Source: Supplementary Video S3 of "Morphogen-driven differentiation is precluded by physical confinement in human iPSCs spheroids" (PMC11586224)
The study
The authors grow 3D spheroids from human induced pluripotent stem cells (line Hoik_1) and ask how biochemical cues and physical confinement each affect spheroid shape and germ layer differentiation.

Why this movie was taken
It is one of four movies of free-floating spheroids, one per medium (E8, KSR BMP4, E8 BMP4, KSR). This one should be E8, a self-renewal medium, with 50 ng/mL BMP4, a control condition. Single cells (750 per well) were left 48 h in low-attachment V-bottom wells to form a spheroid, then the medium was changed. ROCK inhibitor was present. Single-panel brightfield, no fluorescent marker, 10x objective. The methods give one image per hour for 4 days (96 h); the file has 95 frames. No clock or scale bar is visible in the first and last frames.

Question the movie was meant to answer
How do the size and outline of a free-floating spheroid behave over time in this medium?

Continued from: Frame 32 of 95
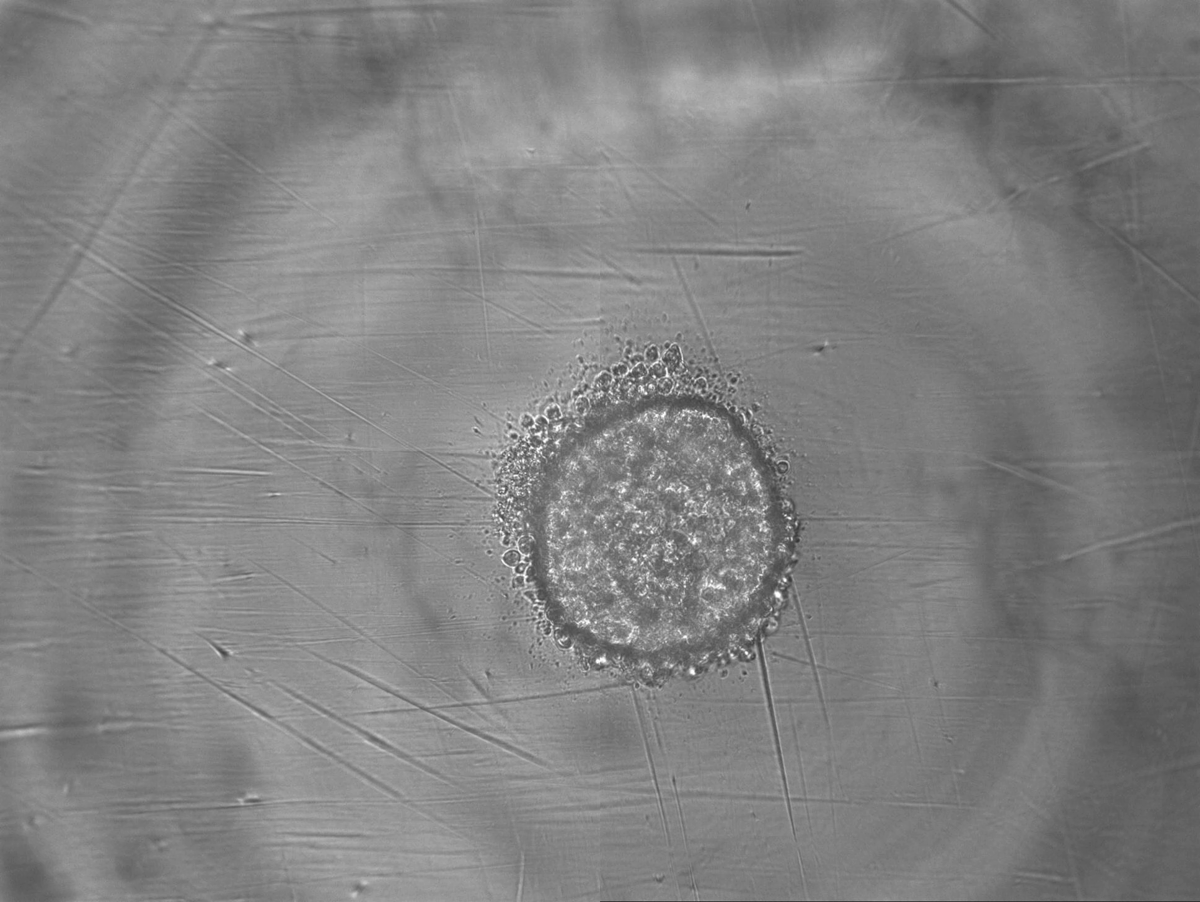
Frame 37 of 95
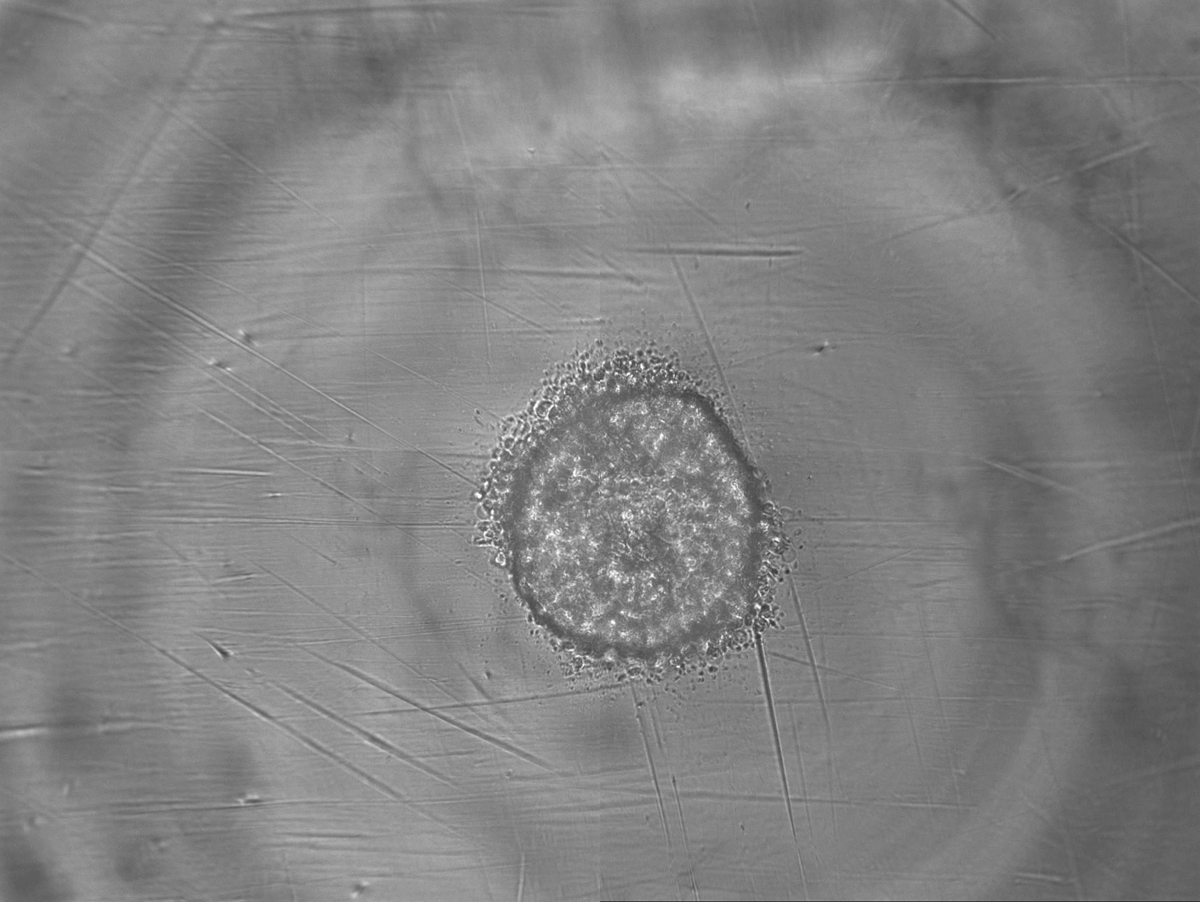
The spheroid neither grows clearly nor loses cohesion over these five hours; it is mainly the loose cells and blebs around it that rearrange. The core's width and height differ from frame 32 by only about 3%, in opposite directions, so tilting or mild deformation explains this better than a change in volume. Proliferation is probably continuing, but brightfield cannot show it.

A cluster of large vesicle-like bodies first stands away from the top, shrinks to one prominent body, then disappears from there. Material next bulges from the left flank, and the lower left rim becomes barer while small bodies gather on the lower right flank. Such uneven turnover fits detachment and redistribution of weakly held or dying cells, with whole-body drift and turning probably contributing.

The outline is again slightly angular, with a flattened upper right side but no bud. The dark rim is narrower in places, which weakens the earlier suggestion of a lasting, more compact outer layer and favours changing curvature or focus.

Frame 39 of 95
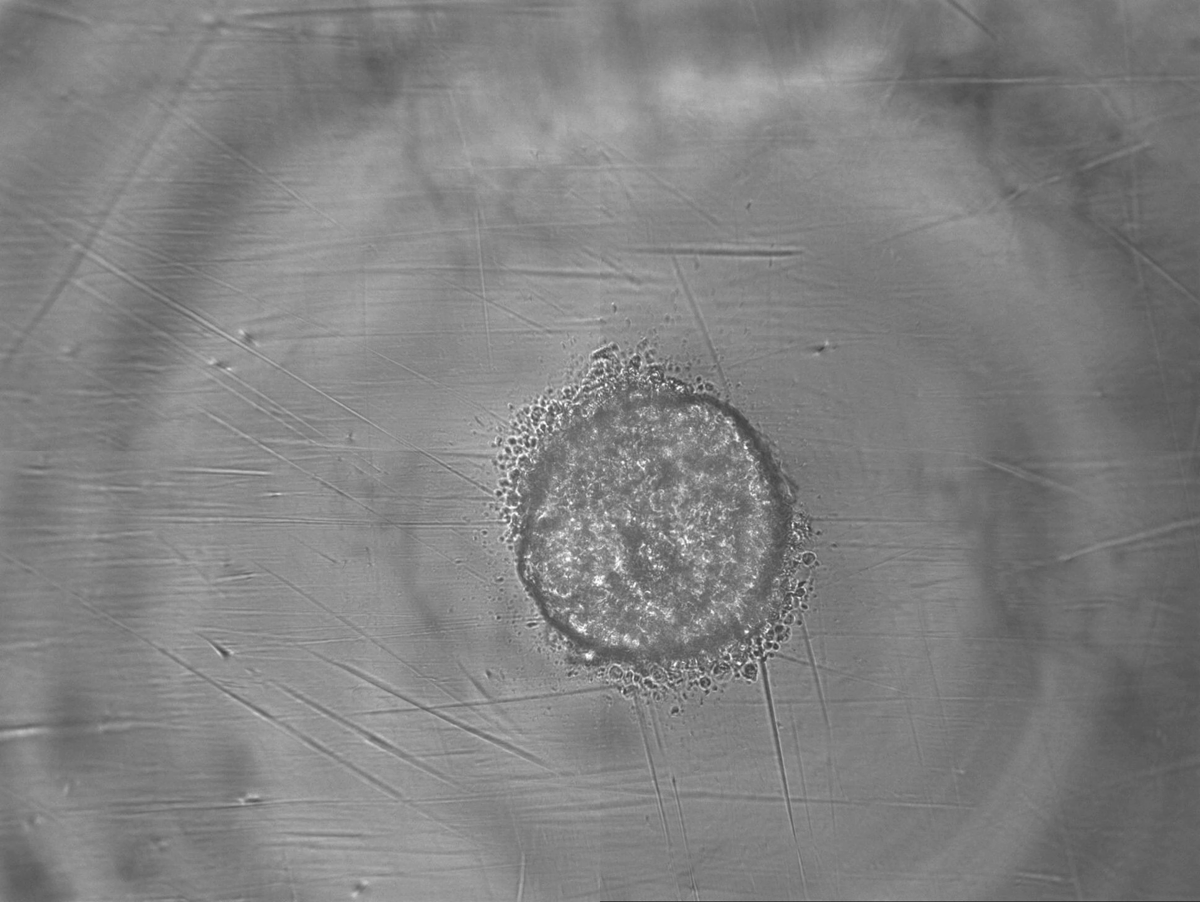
The spheroid rounds up again while its core stays cohesive. Over two hours the core widens steadily by about 7% while its height barely changes, and the flattened upper right side noted at frame 37 bows outward into a nearly circular profile. Daily division would widen a sphere by only about 2% in that time, and in every direction, so this is mainly a change of shape or viewing angle. Tissue surface tension may be relaxing an uneven mass, or an elongated body may have tilted. The shifted pattern of light and dark patches inside the core fits tilting, though focus could contribute.

The loose shell keeps rearranging. The left-flank bulge briefly comes to a point, then spreads into separate bodies higher on that flank, while larger vesicle-like bodies line the lower right, some clear of the rim. A curved fragment appears at the top and stays near there, so much in-plane turning during the last hour is unlikely. Local detachment of weakly held, probably dying cells remains plausible.

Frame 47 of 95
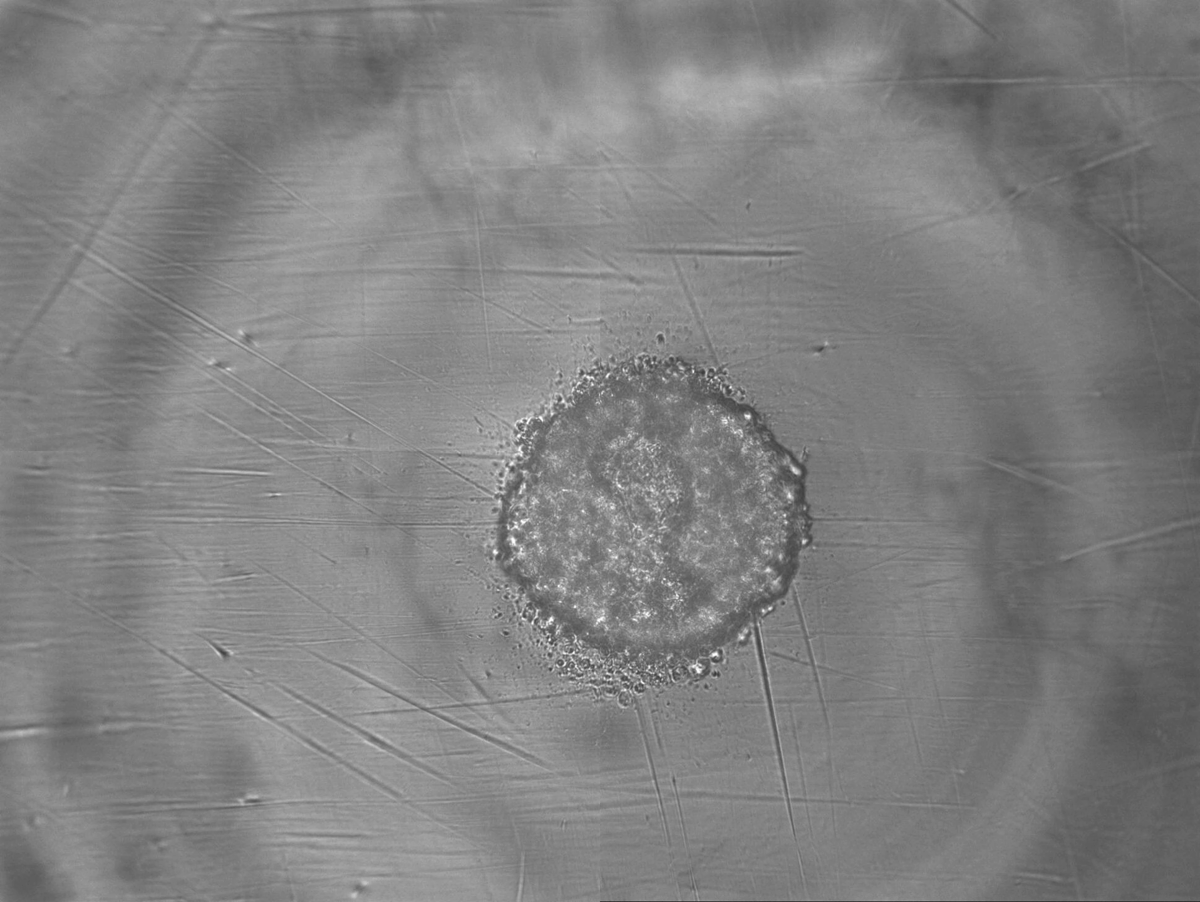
The spheroid enlarges and turns while its surface roughens, probably because proliferation again outpaces cell loss. Its mean diameter rises by about 7% in eight hours, close to the roughly 8% that unopposed daily division would add. The gain is uneven in profile, about 13% in width but only 3% in height, largely because the core is now oval and rotates: its long axis, tilted toward the upper right until frame 44, swings some 40 degrees clockwise to lie nearly level by frame 47. Growth and reorientation together explain the late widening better than flattening alone, though tilt could add to it.

The loose shell at the top and upper left thins early, and the lower right bodies largely disappear, while debris gathers beneath the lower left. Small bright, rounded cells or blebs meanwhile appear along the core's edge, first on the underside and later on the right flank, where the rim turns scalloped and blunt-cornered. These bodies sit against the core, so they may be cells rounding or being extruded, or small surface folds.

A dark oblique streak crosses the core from about frame 41 and steepens as the body turns, persisting as a broader band. Because it rotates with the core it belongs to the tissue, perhaps a shallow cleft or density difference, with focus changing its sharpness; it does not establish a cavity or a new tissue layer.

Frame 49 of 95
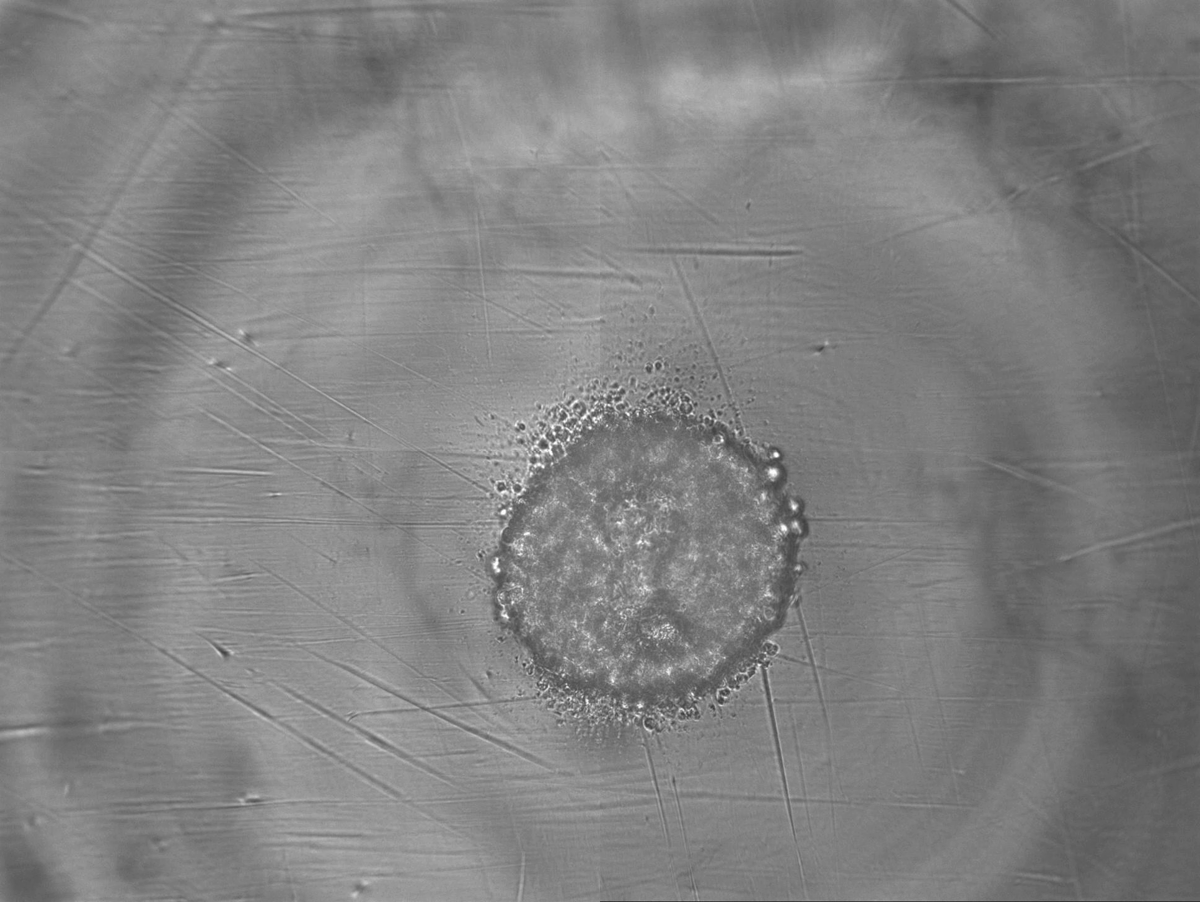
The spheroid slides within its well without measurable growth, and this movement partly separates the cohesive core from its loose coat. The core shifts downward by roughly 15% of its diameter, mostly in the second hour. Its width changes only slightly, and its height dips and then nearly recovers, which fits tilt or mild deformation. This pause does not rule out the growth inferred at frame 47, because two hours of division would add little.

Rounded bodies are left spread above the trailing edge while the layer beneath thins, so some of the apparent new shedding is probably passive redistribution of already weakly held material.

On the upper right flank, the scalloped edge resolves into several bright, bead-like bodies protruding from the rim. This favours rounded or extruding cells, or large blebs, over surface folds, though their viability is unknown. The dark area low in the core moves with the body and now arches over a grainy patch, so it may be a local density difference or surface relief; no cavity is established.

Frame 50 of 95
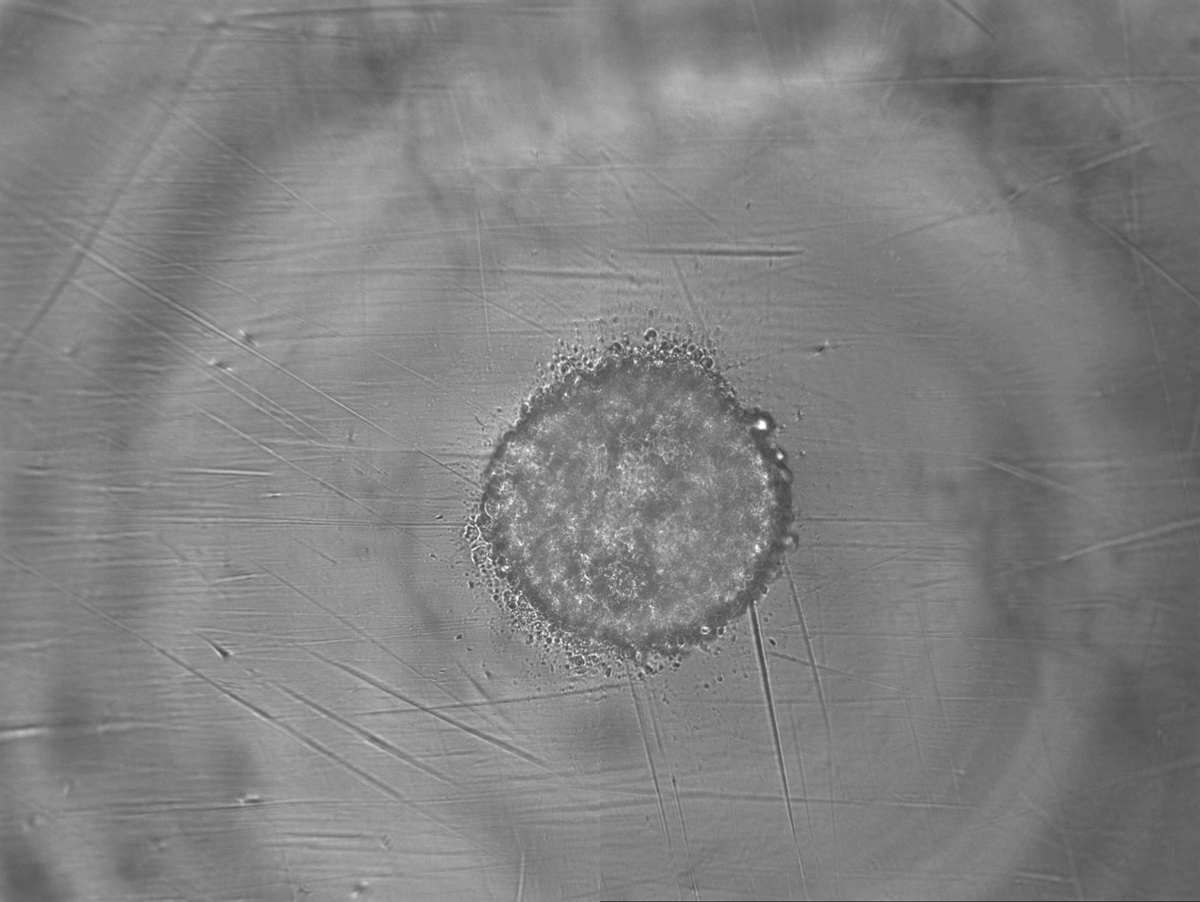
The spheroid shifts back and turns as a whole, so its surface changes owe more to rigid movement than to tissue remodelling. In one hour the core moves upward and slightly left by nearly 20% of its diameter, undoing the slide noted at frame 49 and carrying it somewhat beyond where that slide began. It also rotates roughly 20 degrees clockwise: the grainy patch low in the core, the loose cap at the upper left and the debris underneath all shift that way, leaving the lower right flank barer. An unanchored body carried by fluid movement or settling in the V-shaped well explains this best, though cells could contribute.

The loose bodies follow the turn broadly, so many are probably still weakly attached. The bright bodies on the upper right flank look fewer, but rotation prevents a secure count of losses. The core appears a few percent wider but no taller; tilt or shape relaxation is likelier than one hour's division. The dark arch over the grainy patch softens, further weakening any case for a cavity.

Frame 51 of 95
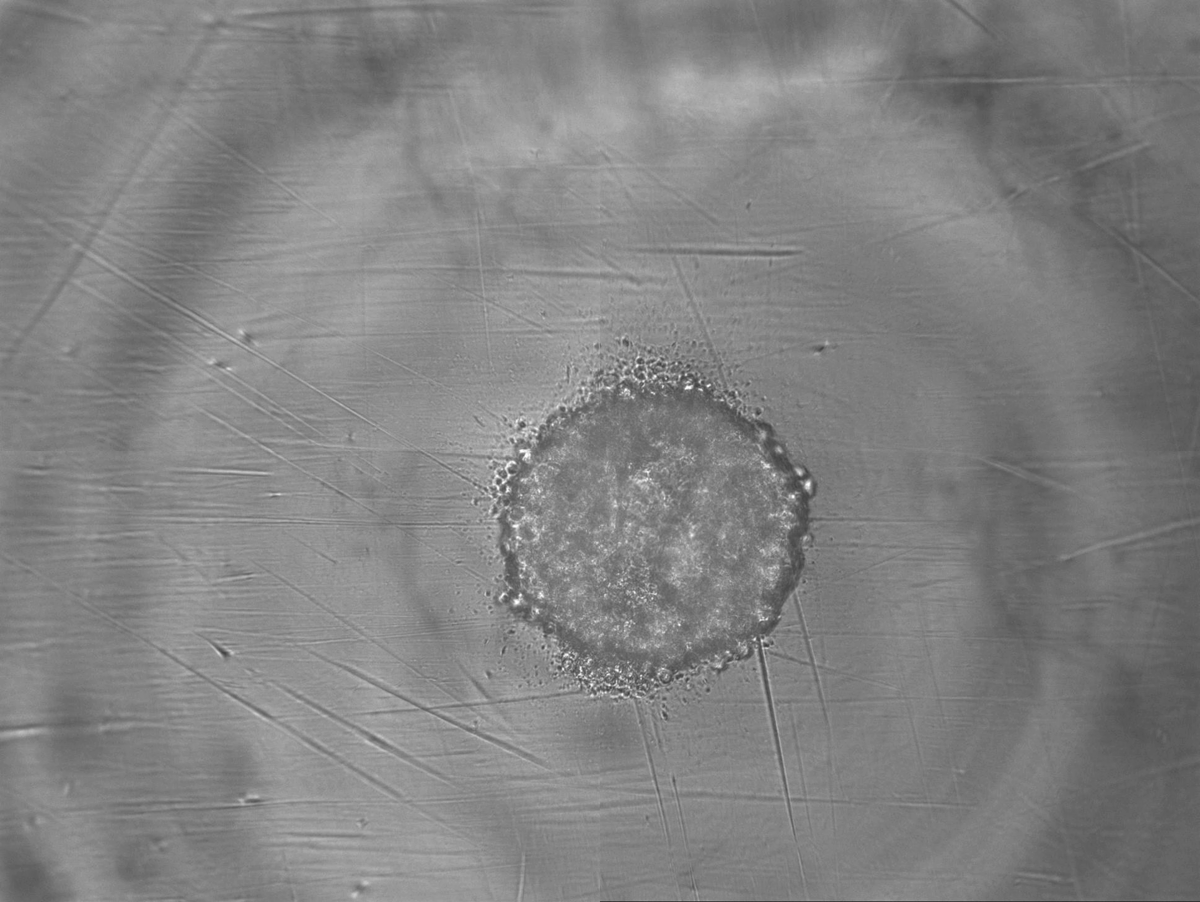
The spheroid slides again as one cohesive body, by roughly 10% of its diameter downward and to the right, while its loose coat is sorted around it. The core is no wider and perhaps slightly shorter, so this hour gives no evidence of growth; the small gain at frame 50 probably reflected tilt.

Rounded bodies and finer particles spread farther beyond the top, the trailing side, as in the slide at frame 49. This again favours passive lag of weakly held material over a burst of shedding.

In-plane rotation alone explains the surface poorly: bodies now cluster higher on the left flank, the lower left coating thins, and material gathers beneath, while the grainy patch low in the core stays near the same angle. Tilting plus local redistribution is more likely. Bright bodies newly evident on the lower left rim may be rounding or extruding cells brought into profile. The dark surround of the grainy patch has largely faded, which fits surface relief or focus rather than a cavity.

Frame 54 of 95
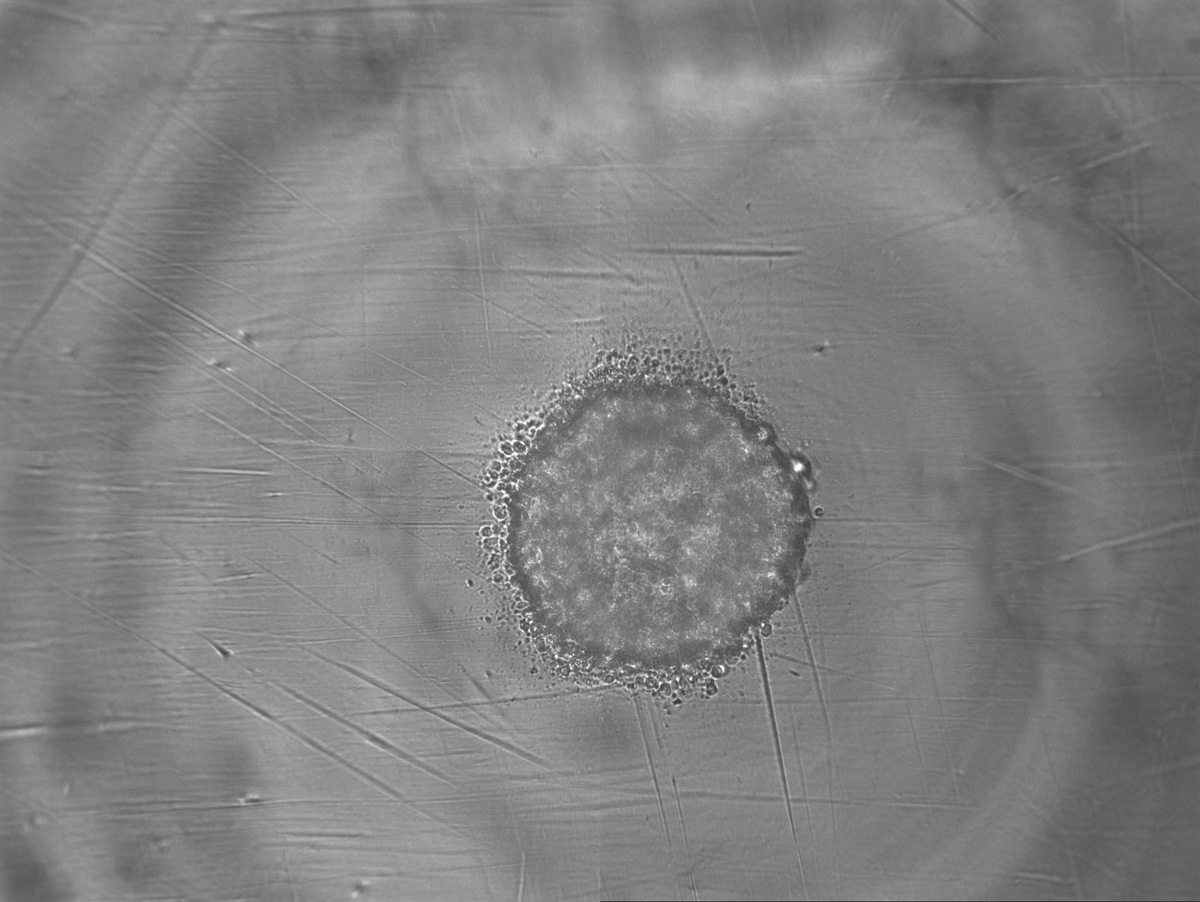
The spheroid holds its size and place for three hours while its cohesive edge smooths and its loose coat thickens. Core width and height stay within a few percent of frame 51, so any division is too little to show or is offset by loss and compaction.

Most of the bright, bead-like bodies that scalloped the rim have gone from profile by frame 53, leaving a rounder edge. They may have been extruded, reabsorbed or tilted out of view. One bright body with a small cluster then appears on the upper right flank in the last hour, so the smoothing is not complete.

Large vesicle-like bodies meanwhile build up along the left flank and spread beneath the core toward the lower right. With little net displacement, passive lag explains this less well than at frames 49 and 51; continued extrusion, or swelling of dying cells, is more plausible, though tilt or debris collecting could contribute. The dark surround of the grainy patch returns briefly and then fades again, as expected for relief or focus.

